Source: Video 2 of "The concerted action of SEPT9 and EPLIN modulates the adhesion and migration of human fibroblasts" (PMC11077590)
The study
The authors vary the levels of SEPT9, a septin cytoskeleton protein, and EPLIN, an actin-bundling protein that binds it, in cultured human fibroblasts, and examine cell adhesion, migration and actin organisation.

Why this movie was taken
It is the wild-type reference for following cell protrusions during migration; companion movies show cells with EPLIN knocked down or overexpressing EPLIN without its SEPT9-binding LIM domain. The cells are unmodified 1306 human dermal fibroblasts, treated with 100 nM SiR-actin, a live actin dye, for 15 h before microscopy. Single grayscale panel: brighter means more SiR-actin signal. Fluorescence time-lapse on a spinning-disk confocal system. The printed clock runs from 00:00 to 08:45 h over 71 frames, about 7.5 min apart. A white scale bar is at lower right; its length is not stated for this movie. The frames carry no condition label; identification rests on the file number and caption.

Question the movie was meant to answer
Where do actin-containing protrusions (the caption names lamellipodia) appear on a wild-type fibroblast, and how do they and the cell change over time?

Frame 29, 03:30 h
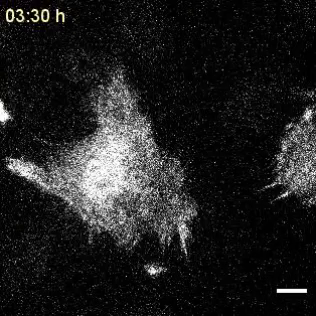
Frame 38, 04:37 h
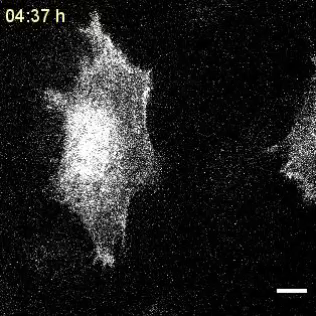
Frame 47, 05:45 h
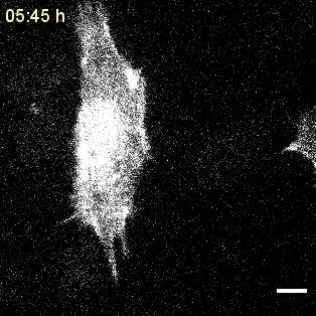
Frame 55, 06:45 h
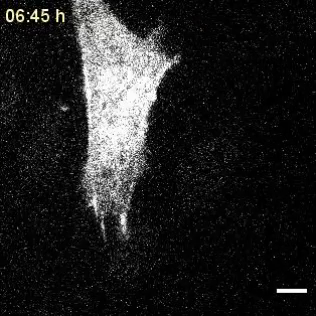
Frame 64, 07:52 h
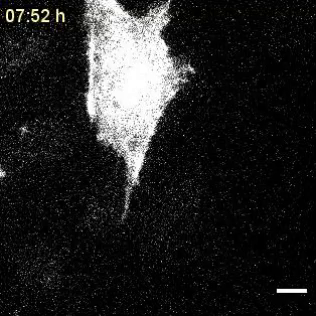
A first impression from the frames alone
SiR-actin signal climbs for hours, beginning while the cell elongates and well before it compacts. Seen: a bright body zone first stands out at about 02:45–03:00, as the contact thins. It strengthens through elongation (04:37–05:45), and much of the cell is saturated by 08:45. The open background stays dark, as the earlier notes recorded. The cell was already 15 h in dye, so simple loading should be near its plateau (established expectation, not tested here). Inference: rounding alone cannot easily explain a rise that starts during elongation. Candidates are a real gain in polymer after loss of contact, jasplakinolide-like stabilisation by the dye, slower dye efflux, gradual thickening, focus change, or light stress. If the dye causes it, the late stall is not normal wild-type behaviour.

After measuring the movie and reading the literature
Fibroblast brightens partly because it gets smaller
In one live actin movie, one fibroblast doubles in average brightness over six hours; its shrinking outline explains the first step and the ups and downs, but a slow rise in total signal remains that cannot be called new actin, because dye build-up, thickening, slow drift or another label would look the same.

The first reader saw one fibroblast brighten for hours after parting from its neighbour and argued that rounding could not explain it, because the climb begins during elongation. No raw z-stack, height measurement or second wild-type movie exists here, so thickening and any biological cause stay untested.

The brightening is real in this 1 cell. Its mean rises from 91-94 to 180 between about 03:00 and 08:45, and saturated pixels from 1% to 38%. Body and edge both brighten. The bright body zone, however, is visible already at frames 13-19.

The timing argument fails. As the cell lengthens it narrows (182 to 264 px long, 150 to 92 px wide), and its footprint falls 13% just as the mean jumps 26%. With the whole cell in view, brightness follows area to the power -1.15 plus 10% per hour; the link beats all circular shifts, though 19 frames cannot give p below 0.07. The mean falls when the cell re-spreads. Lagged changes in Video 3 show the same link (slope -0.92, 29 pairs); Video 4 shows it weakly (-0.45, 12 pairs), with one of two runs lacking it. In one Video 3 run the mean climbs 24% per hour with total signal flat, so shape alone can produce a strong climb.

But shape is not the main part throughout. In frames 26-44 integrated signal rises 22%, so only about 30% of the net log rise goes with area. Later the area term weakens (-0.59), cropping confounds it, and the edge band and brightest zone follow area poorly.

The remaining rise is unassigned. It is absent in 3 of 3 Video 3 runs and clear in 1 of 2 Video 4 runs. Slow dye uptake has been reported at 7% per hour in chick embryos; efflux limits this dye in U-2 OS cells. Projection is unstated for this movie. Global drift is not excluded: a dim oval and the cell's core rise at about 3.5% per hour, although background falls. A polymer gain after contact loss rests on one event, and the neighbour shows no sustained rise.

One labelling oddity needs the authors' metadata: other objects in the field are only faint ovals, unlike the dye staining in Fig 7.

The paper discusses only where protrusions form; the figures opened (2, 3, 5-7, S4, S5) show no brightness over time. Verdict: real brightening, partly shape, the rest unexplained; low interest.

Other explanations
For the remaining rise in total signal (about 6-10% per h early, 3% per h after f45):
Dye accumulation or slower efflux in this cell, 30%. For: 7% per h uptake at 50 nM in chick embryos; efflux limits SiR-actin in U-2 OS; the edge band also rises, 13% per h with only a weak area term (f26-44). Against: 15 h preloading; no rise in V3 in 3 of 3 runs.
Axial sampling/projection or out-of-focus light, 25%. Projection for this movie is not stated. No clean focus measure is possible here: edge gradient rises 11->22 with brightness.
Rising sparse reporter, 20% (see novel case).
Slow global drift in gain or illumination, 10%. Against: background falls. For: one dim oval rises 3.5% per h (p=0.055) and the cell's fixed-area core rises 3.6% per h, the same rate, though the core is saturating. I cannot exclude it.
F-actin gain after contact loss, or dye-driven stabilisation, 10%. One event; the former neighbour shows no sustained rise (median 58.7-102, 52.9 at f35; partly out of frame).
Remaining 5% unspecified. Bleaching has the wrong sign. Black clipping does not fit: background sits above zero with 6-8% zero pixels.

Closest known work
PMC8303455 (opened): SiR-actin signal in chick embryos rises linearly (7% per h at 50 nM, 21% per h at 240 nM), then declines. Same: hours-long rise of similar rate. Different: whole tissue, dye present from the start. What is left as new is only a single preloaded fibroblast where the rise is superposed on shape changes.
PMC12684325 (opened): efflux limits SiR-actin in U-2 OS; SiR-actin can induce non-physiological actin phenotypes. Same dye; no shape-linked single-cell time course in the passages read.
PMC5552318 (not opened, abstract): jasplakinolide and cell rounding. PMC4761371 (not opened, abstract): contact inhibition of locomotion.
That projected brightness depends on thickness is established knowledge; searches in checks gave no specific paper.

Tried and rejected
Earlier statement that shape explains about half: withdrawn as a general figure; it holds only for f26-71, where area is cropped. Simple pooled area slopes in V3/V4 (+0.09, -0.10) pool different runs and drift; lagged differences were used instead, and both are reported. V4 mean has no clear trend with time (rho -0.19), V3 falls (rho -0.64). Edge band and brightest-3,000-px zone have weak area exponents (-0.41, -0.55 early; -0.54, -0.16 late), against a uniform shape effect; only the middle body zone follows -1.09 early, and -0.18 late. Watershed separation of touching cells is unreliable in f1-12. Detrended integrated signal correlates with area -0.48 (f26-44) and +0.50 (f26-71), so it is not independent of area. V3/V4 cells leave the frame (48 of 84 and 21 of 63 measured frames fully inside).

